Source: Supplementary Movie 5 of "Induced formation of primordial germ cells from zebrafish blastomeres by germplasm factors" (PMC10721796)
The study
Primordial germ cells (PGCs) are the embryonic precursors of sperm and eggs. In fish they are specified by maternally inherited germplasm factors. The authors inject a mix of mRNAs for nine such factors (9GM: vasa/ddx4, dazl, piwil1, dnd1, nanos3, tdrd6, tdrd7a, dazap2 and buc) into zebrafish embryos and test what it does to cell fate.

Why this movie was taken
It belongs to the experiments in which one blastomere of a 128-cell embryo is injected with 9GM mRNA, instead of the whole egg being injected or cells being transplanted. Green is GFP-UTRnanos3, a reporter mRNA normally specific to endogenous PGCs and used here to label putative induced PGCs; grey is the transmitted-light image of the embryo. One panel, a single embryo, fluorescence microscopy. The printed clock runs from 0 to 455 min. Embryo stage at 0 min, scale, frame interval, injection position and whether gene-editing reagents were co-injected are not stated for this movie.

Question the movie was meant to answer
What do the GFP-labelled cells do over the time filmed, and where are they in the embryo?

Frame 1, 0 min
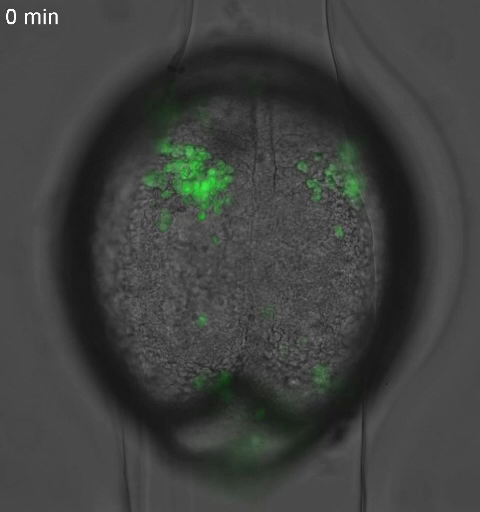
Zebrafish PGCs normally arise where cells inherit maternal germplasm, then crawl through the embryo as single cells and loose groups, steered by the chemokine Cxcl12a through the receptor Cxcr4b, until they gather bilaterally where the gonads will form. In the soma, miR-430 silences and clears nanos3-3'UTR mRNAs, whereas Dnd1 shields them in PGCs; Dazl does the same for the related tdrd7 3'UTR, though it was reported not to suffice for the nanos one (then called nanos1) [PMC2759513]. GFP therefore persists in germ-like cells. Here the descendants of one blastomere given 9GM are being tested for behaviour: do they migrate and gather as PGCs do, or stay where their clone was scattered? GFP alone cannot settle this, because the injected dnd1, perhaps with dazl, could itself preserve the reporter.

The embryo is in early segmentation: two parallel boundaries mark the notochord at the midline, and faint oblique furrows already cut the mesoderm on both sides of it, level with and headward of the labelled cells. Behind them the mesoderm is still unsegmented as far as the notched end, which is therefore probably the forming tail bud. GFP-positive cells, many of them rounded and distinct, already lie on both sides of the axis, in a dense, bright cluster on one side and a sparser group opposite. Stragglers lie far from these, some near the midline and some at the tail end. This paired arrangement suggests directed gathering, but no movement has been seen yet.

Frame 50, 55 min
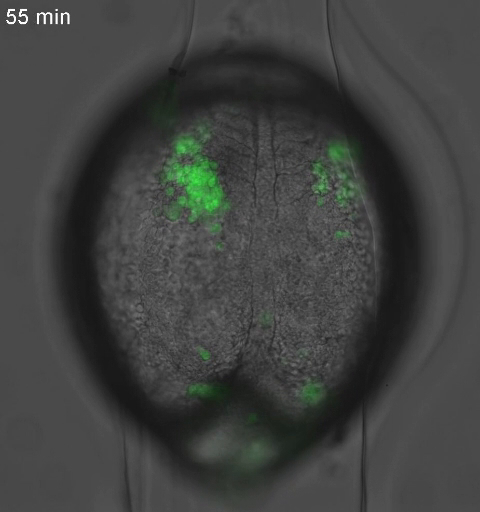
The labelled cells are drawing together into two strips beside the forming somites, as migrating PGCs would. In the larger cluster, lateral outliers move in while the inner edge backs slightly away from the midline, leaving it narrower and longer along the axis; the unlabelled tissue lateral to it moves medially at least as far, so convergence alone can explain the inward part. Opposite, the innermost cells shift outward, away from the notochord, into a tighter column, while the tissue around them moves slightly medially. That favours active crawling, probably guided by Cxcl12a, although widening somites could also push cells aside. In wild-type embryos, PGCs gather at an intermediate target beside somites 1 to 3 early in segmentation [PMC3171466].

Transverse somite furrows beside the notochord are now clearer. The most telling cell lies between the larger cluster and the tail end. It travels straight tailward by well over a somite length in the first 40 minutes, about five times as far as the tissue around it, appearing briefly as two or three bodies in a row, then stops and edges back headward by 55 min. Axis extension cannot account for that, so it probably crawls, but away from the cluster: motility here is not the same as homing.

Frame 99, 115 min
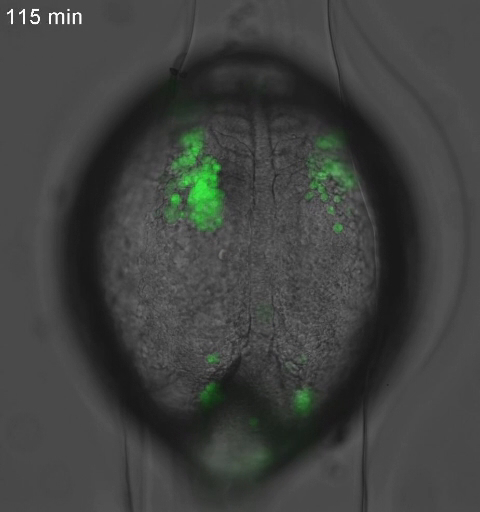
The labelled cells keep gathering beside the somites. Two stragglers trailing the larger cluster on its tailward side disappear into its rear edge, one after the other. The last one visibly moved headward while that edge extended slightly tailward, so cell migration explains the closure better than tissue stretching, although I cannot see protrusions. Cxcl12a-guided crawling remains the probable mechanism. The cluster is now a compact strip along the somites, with a few cells still separate on its lateral side.

On the opposite side, the two subgroups have merged into a looser field of rounded cells, and a trailing cell has edged closer to it. Their inner margin has not kept moving outward, which weakens my earlier use of that shift as evidence for crawling.

The tail-end groups behave differently: both shift toward the midline almost symmetrically without advancing headward. Converging posterior tissue is probably carrying them, so GFP-positive cells do not all behave like migrating PGCs.

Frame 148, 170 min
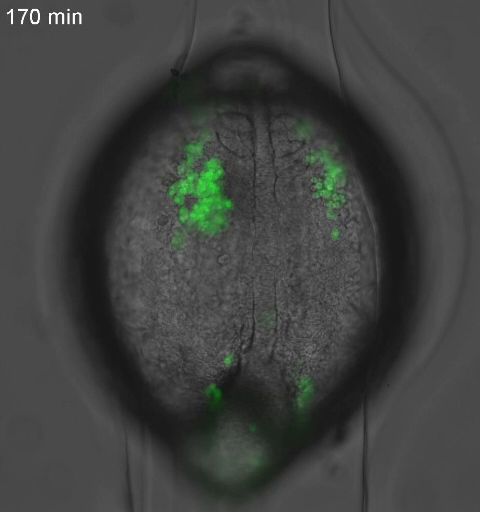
The labelled cells are still rearranging and packing together beside the somites, with little net advance along the trunk. In the larger cluster, lateral cells that lay across a gap now join the main mass, leaving only a small unlabelled space between them. The inner edge bulges a little toward the midline. One large, faint cell does the opposite: starting among the lateral cells, it moves tailward by nearly a somite length, most of it after 135 min, and leaves the cluster, while the unlabelled tissue beside it moves only about a third as far. It is probably crawling out, or being squeezed out as its neighbours pack. Opposite, the loose field narrows as its lateral cells draw in, making a column, while the last trailing cell only drifts with the tissue. PGCs arriving near a Cxcl12a source would probably behave like this, but mediolateral convergence of the mesoderm could contribute.

The most headward, out-of-focus group beside that column separates from it, drifting headward and toward the midline, probably carried with trunk tissue as the somites become better defined.

At the tail end, one cell moves to the midline, its neighbours hardly shift, and the opposite group stretches along the axis. That asymmetry weakens my picture of uniform, symmetric convergence there, and none has joined the main clusters.

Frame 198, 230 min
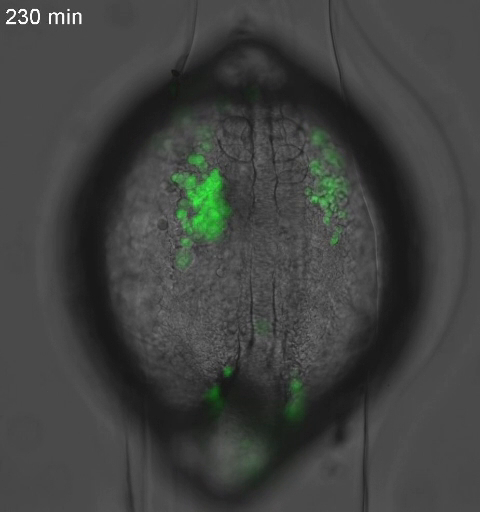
The labelled cells hold their places beside the somites but keep changing neighbours, as motile cells near their target might. In the larger cluster the small unlabelled space closes and the core becomes denser, while cells at the headward edge loosen into a pair and a short lateral chain. The lateral straggler moves tailward, mostly in the first 30 minutes, and ends farther from the core with another cell between them. Unlabelled landmarks and somite furrows also shift slightly tailward, so tissue drift explains part of this and most of the cluster's displacement, but not the straggler's full distance.

Opposite, the column stays loose. The out-of-focus headward group first continues toward the midline, then turns back laterally and tailward to approach the column. This reversal weakens my view that trunk tissue simply carried it; active crawling is now more likely.

At the tail end, one group shifts toward the midline while the others mostly follow tissue drift; none joins the clusters.

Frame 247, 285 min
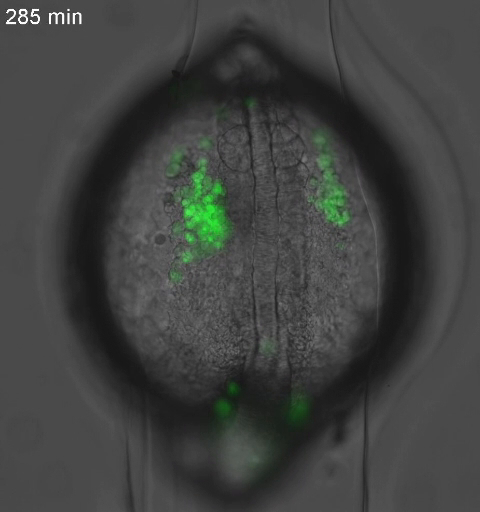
The labelled cells are lengthening into strips beside the axis and taking in neighbours. The clearest case is the trailing cell on the sparser side. It turns headward at about 250 min, covers roughly two thirds of a somite length, and joins the column at about 275 to 280 min, while nearby somite furrows and the unlabelled tissue lateral to it drift slightly tailward. Drift cannot carry a cell against its own direction, so active crawling, probably toward Cxcl12a, is the better explanation. A much fainter cell remains behind. The headward group there first separates from the column, then lines up in single file with it.

In the larger cluster, the lateral chain folds into the main mass and dimmer cells bridge the core to the neighbour on its tailward side. The straggler now moves about as far as an unlabelled landmark beside it, so here it is probably just carried.

The notochord boundaries become continuous toward the tail as the axis matures. The tail-end cells shift tailward and slightly medially with that tissue and still show no homing.

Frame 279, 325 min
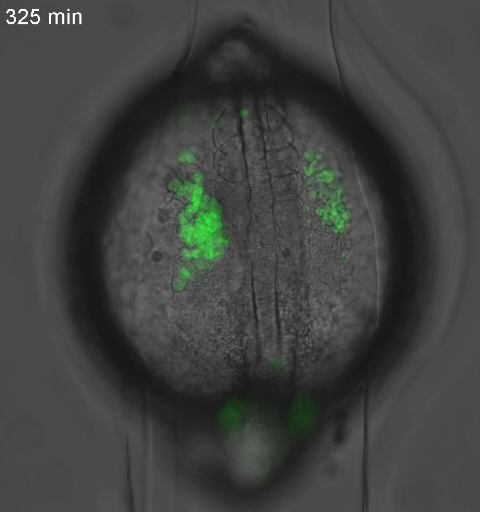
The labelled cells keep consolidating beside the somites, while the main masses move tailward at about the speed of the somites and are probably mostly carried. On the larger side, the tailward straggler reaches its neighbour by about 300 min, and dim, rounded cells then link both to the core. It shifts tailward less than the somites or the unlabelled landmark beside it, so it closes in relative to the tissue. Crawling or cell-cell adhesion fits better than the passive transport I inferred before. At the headward edge, bright cells extend as a narrow neck, mainly in the last 10 minutes, and meet a lateral rounded cell; two fainter cells beyond it come together.

Opposite, the single file folds into a wider, shorter group, its headward cells moving tailward faster than the somites. The faint trailing cell dims to small specks, perhaps through defocus or fragmentation.

More somite furrows become distinct. The tail-end cells move tailward with the tissue and blur out of focus, still without homing.

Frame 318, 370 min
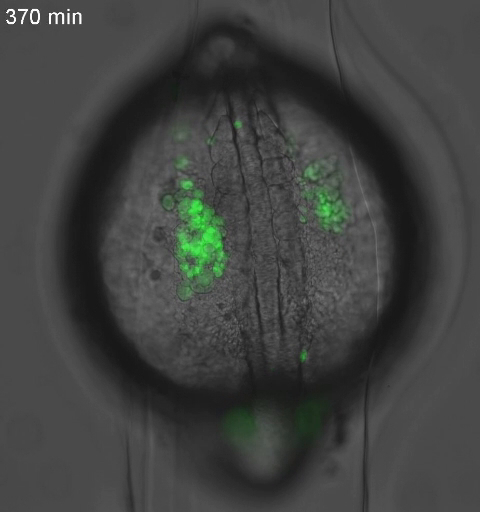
The labelled cells keep compacting beside the somites. On the larger side, the headward neck retracts into the core by about 340 min, leaving the lateral rounded cell separate; another cell later closes on the headward edge. At the tailward edge, bright cells fill in around the dim, rounded ones, and the straggler's group becomes part of the mass. The core travels about as far as the unlabelled landmark beside it, so tissue carries the whole while cells rearrange within it, probably by crawling and adhesion.

Opposite, the group's tailward tip holds its position as nearby somites drift tailward, and a few small labelled cells or fragments appear along the somite border. The specks of the faint trailing cell vanish.

One tail-end cell makes the clearest solo journey here. Faint and blurred over the notochord at first, it moves sideways past the notochord boundary and across the presomitic mesoderm to that tissue's lateral border, about a somite length, sharpening as it comes into focus. Between about 335 and 360 min it also edges headward by roughly half a somite length while the tissue around it drifts tailward, and then drifts with it. Tissue tilt explains only a small part of this. I had described the tail-end cells as passively carried; this one probably crawls, from the midline to the lateral mesoderm edge where PGCs normally travel, though it has not reached a cluster.

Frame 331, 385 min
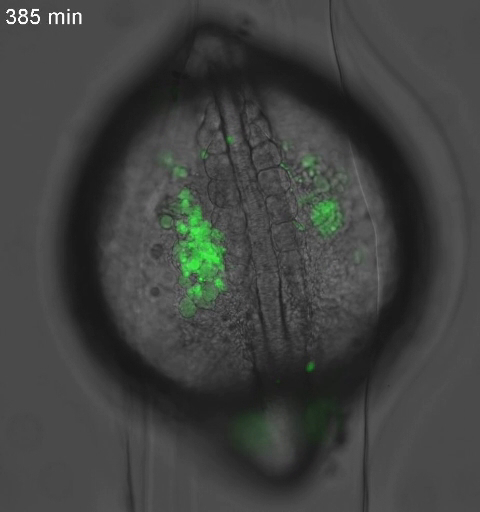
The labelled cells on the sparser side now sort into a tight ball, leaving dimmer, rounded cells loose at its headward edge. The ball moves tailward only about half as far as the neighbouring somites, but the unlabelled tissue lateral to the axis lags them in the same way, so it may simply be carried. Cell-cell adhesion and crawling could both compact it, though the dimmer cells may just be out of focus. One dim cell or fragment leaves its lateral edge and, after 380 min, ends well tailward, outpacing the tissue. Along the somite border, small labelled pieces become more numerous and elongated: thin cells, or debris from dying ones.

On the larger side, the cell that was closing on the headward edge joins by about 380 min and the mass tapers headward. Its tailward rim travels with the unlabelled landmark beside it, so the bulk is still carried. Two faint cells farther headward draw together without joining.

The tail-end cell that seemed to crawl headward now shifts tailward and sideways with the axis, so that movement was not sustained homing.

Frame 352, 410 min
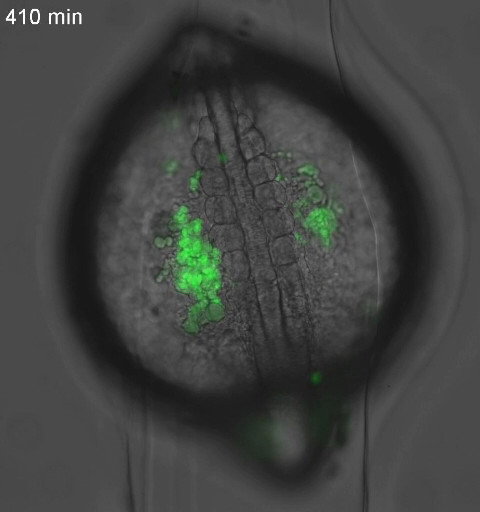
On the larger side, a labelled cell just headward of the cluster nears its tip by about 400 min but links instead with a cell at the somite border by 410 min. The border cell drifts with the somites, while its partner moves medially as the axis shifts the opposite way. That favours crawling or adhesive pulling over transport, but contact is not irreversible capture by the main mass. The core stays dense and, with its dim rear cells, travels tailward at about tissue speed. Its dim lateral cell appears paired at the end, possibly by division or a neighbour entering focus.

Opposite, the ball loosens by about 395 min and only partly repacks, so my stable sorting interpretation looks too strong; focus may contribute. The group drifts tailward less than the somites but at nearly the pace of unlabelled tissue lateral to them, so transport is enough to explain it. The dim cell that left its lateral edge keeps moving tailward and outward until it blurs away near the embryo's margin by about 405 min. Beside the group, one dim, rounded cell sits among many small rounded bodies, which may be fragments of dying cells, though without a death marker small unlabelled cells remain possible.

The midline and tail-end cells mainly follow the tissue, still without homing.

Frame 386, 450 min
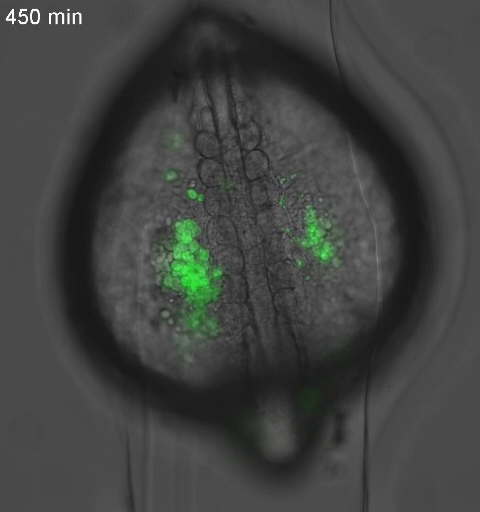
The labelled cells are still rearranging within two masses that remain beside the somites. On the sparser side, the headward cells travel tailward about twice as far as the somites, mostly by 430 min, and close up on the former ball to make a short column. That favours crawling or adhesive pulling; the ball itself moves at about somite speed, as does the unlabelled tissue lateral to the axis.

The larger mass does not keep up. It stays almost still until 430 min and covers only about half the distance of the somites beside it, somewhat less than the unlabelled tissue lateral to it, so the somites slide past it. Its cells could be holding back by crawling, but the tilting axis moves high and low tissue by different amounts and could produce part of this. A medial bulge extends headward by 420 min and then folds back into a rounded tip. Many small, dim bodies appear along the lateral edge from 430 min; they could be dying cells or unlabelled neighbours entering focus. The rear and tail-end cells blur from about 435 min, probably as the axis tilts, so their dimming need not mean reporter loss.

The somite-border pair closes up by about 425 min, rounds into two touching cells, and then rides with the somites. The stragglers remain outside, so gathering is bilateral but incomplete.

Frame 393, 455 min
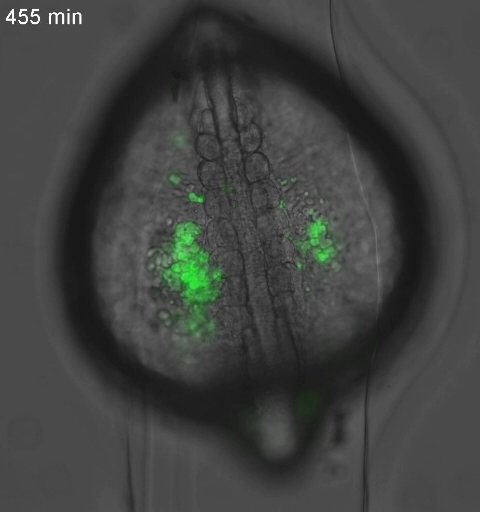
The labelled cells end the movie still gathered in two masses beside the somites, and the sparser one is still rearranging. Its narrow headward tip is lost, leaving two tight clumps joined laterally, so the short column of my last note was brief. The tip cells probably pulled back into the group, but a focus shift could also have hidden them, since several small, unlabelled rounded bodies come into view there.

The dense core of the larger mass mainly rides tailward with the somites, as does the somite-border pair, now closely pressed together. Beside the core, the dim bodies look like whole rounded cells with clear outlines, which favours weakly labelled or unlabelled neighbours over fragments. The stragglers headward of it edge medially without joining.

Over the whole period, most labelled cells kept a bilateral, gonad-like position, consistent with PGC behaviour. The exceptions and the lack of a second marker leave germ-cell identity unproven.

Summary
Germplasm factors can protect nanos3-3'UTR transcripts from somatic clearance, and PGCs normally follow Cxcl12a through Cxcr4b to bilateral gonadal sites. Here the GFP-positive cells already flank the axis at 0 min, as the first visible somite furrows form, in a dense group and a sparser one, so their initial arrival was not filmed. By 170 min both groups are narrower and more compact beside the somites, having taken in nearby cells. Between about 250 and 280 min a trailing cell on the sparser side moves headward against tissue drift and joins its group, the best evidence for crawling toward a mass. Other cells crawl elsewhere: one heads tailward far faster than the tissue in the first 40 min, another crosses from the midline to the lateral edge of the presomitic mesoderm at about 325–355 min. The masses themselves are mostly carried tailward with the tissue while their cells rearrange, and neither advances tailward past the somites. The sparser group compacts into a ball by 385 min, loosens, and ends as joined clumps. At 455 min both groups still flank the somites, with stragglers outside. Tail-end cells never join. Guidance by Cxcl12a and adhesion are inferred, not shown.

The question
The movie answers this partly. Most labelled cells gather, rearrange and remain in two unequal masses lateral to the trunk somites, a gonad-like position: 0 and 170 min show the compaction, 325 to 455 min its maintenance. The 250–280 min sequence supports active movement, but tissue transport and convergence explain much of the rest. Others stay near the midline, along the somite border or at the tail end. Wild-type PGCs pass from the level of somites 1–3 to that of somites 8–10 [PMC3171466]; that tailward step is not seen here, and the somite level cannot be counted because the headward end is out of view. The movie shows PGC-like position and some PGC-like behaviour. It does not establish germ-cell identity, because injected Dnd1, perhaps with Dazl, could stabilize the reporter, nor does it show that 9GM caused the behaviour, as there is no control or independent marker.

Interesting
First, the two masses differ greatly in size, yet both sides are populated. The clone may have scattered unequally, with cells homing to the nearer side. The asymmetry is clear; the cause is a guess. Tracking a photoconverted clone from injection, with and without Cxcl12a or Cxcr4b, would test it.

Second, cells outside the masses keep GFP for hours, and at least two of them appear to crawl, yet they do not reach a mass, so reporter retention, motility and homing may be separable. In other work PGCs move even without chemokine signalling but need Cxcl12a to reach their targets [PMC8260996]. I am moderately sure, although blur limits late tracking. Staining for endogenous Vasa protein or an uninjected germ-cell transcript, together with cxcr4b, could reveal incomplete conversion.

Third, small labelled bodies line the somite border on the sparser side at 385 and 455 min, and dim or unlabelled rounded bodies surround both masses late on. They could be dying cells, somatic descendants losing the reporter, or neighbours entering focus. I am unsure which. Confocal imaging with a membrane lineage tracer and an active-caspase-3 stain would distinguish these.

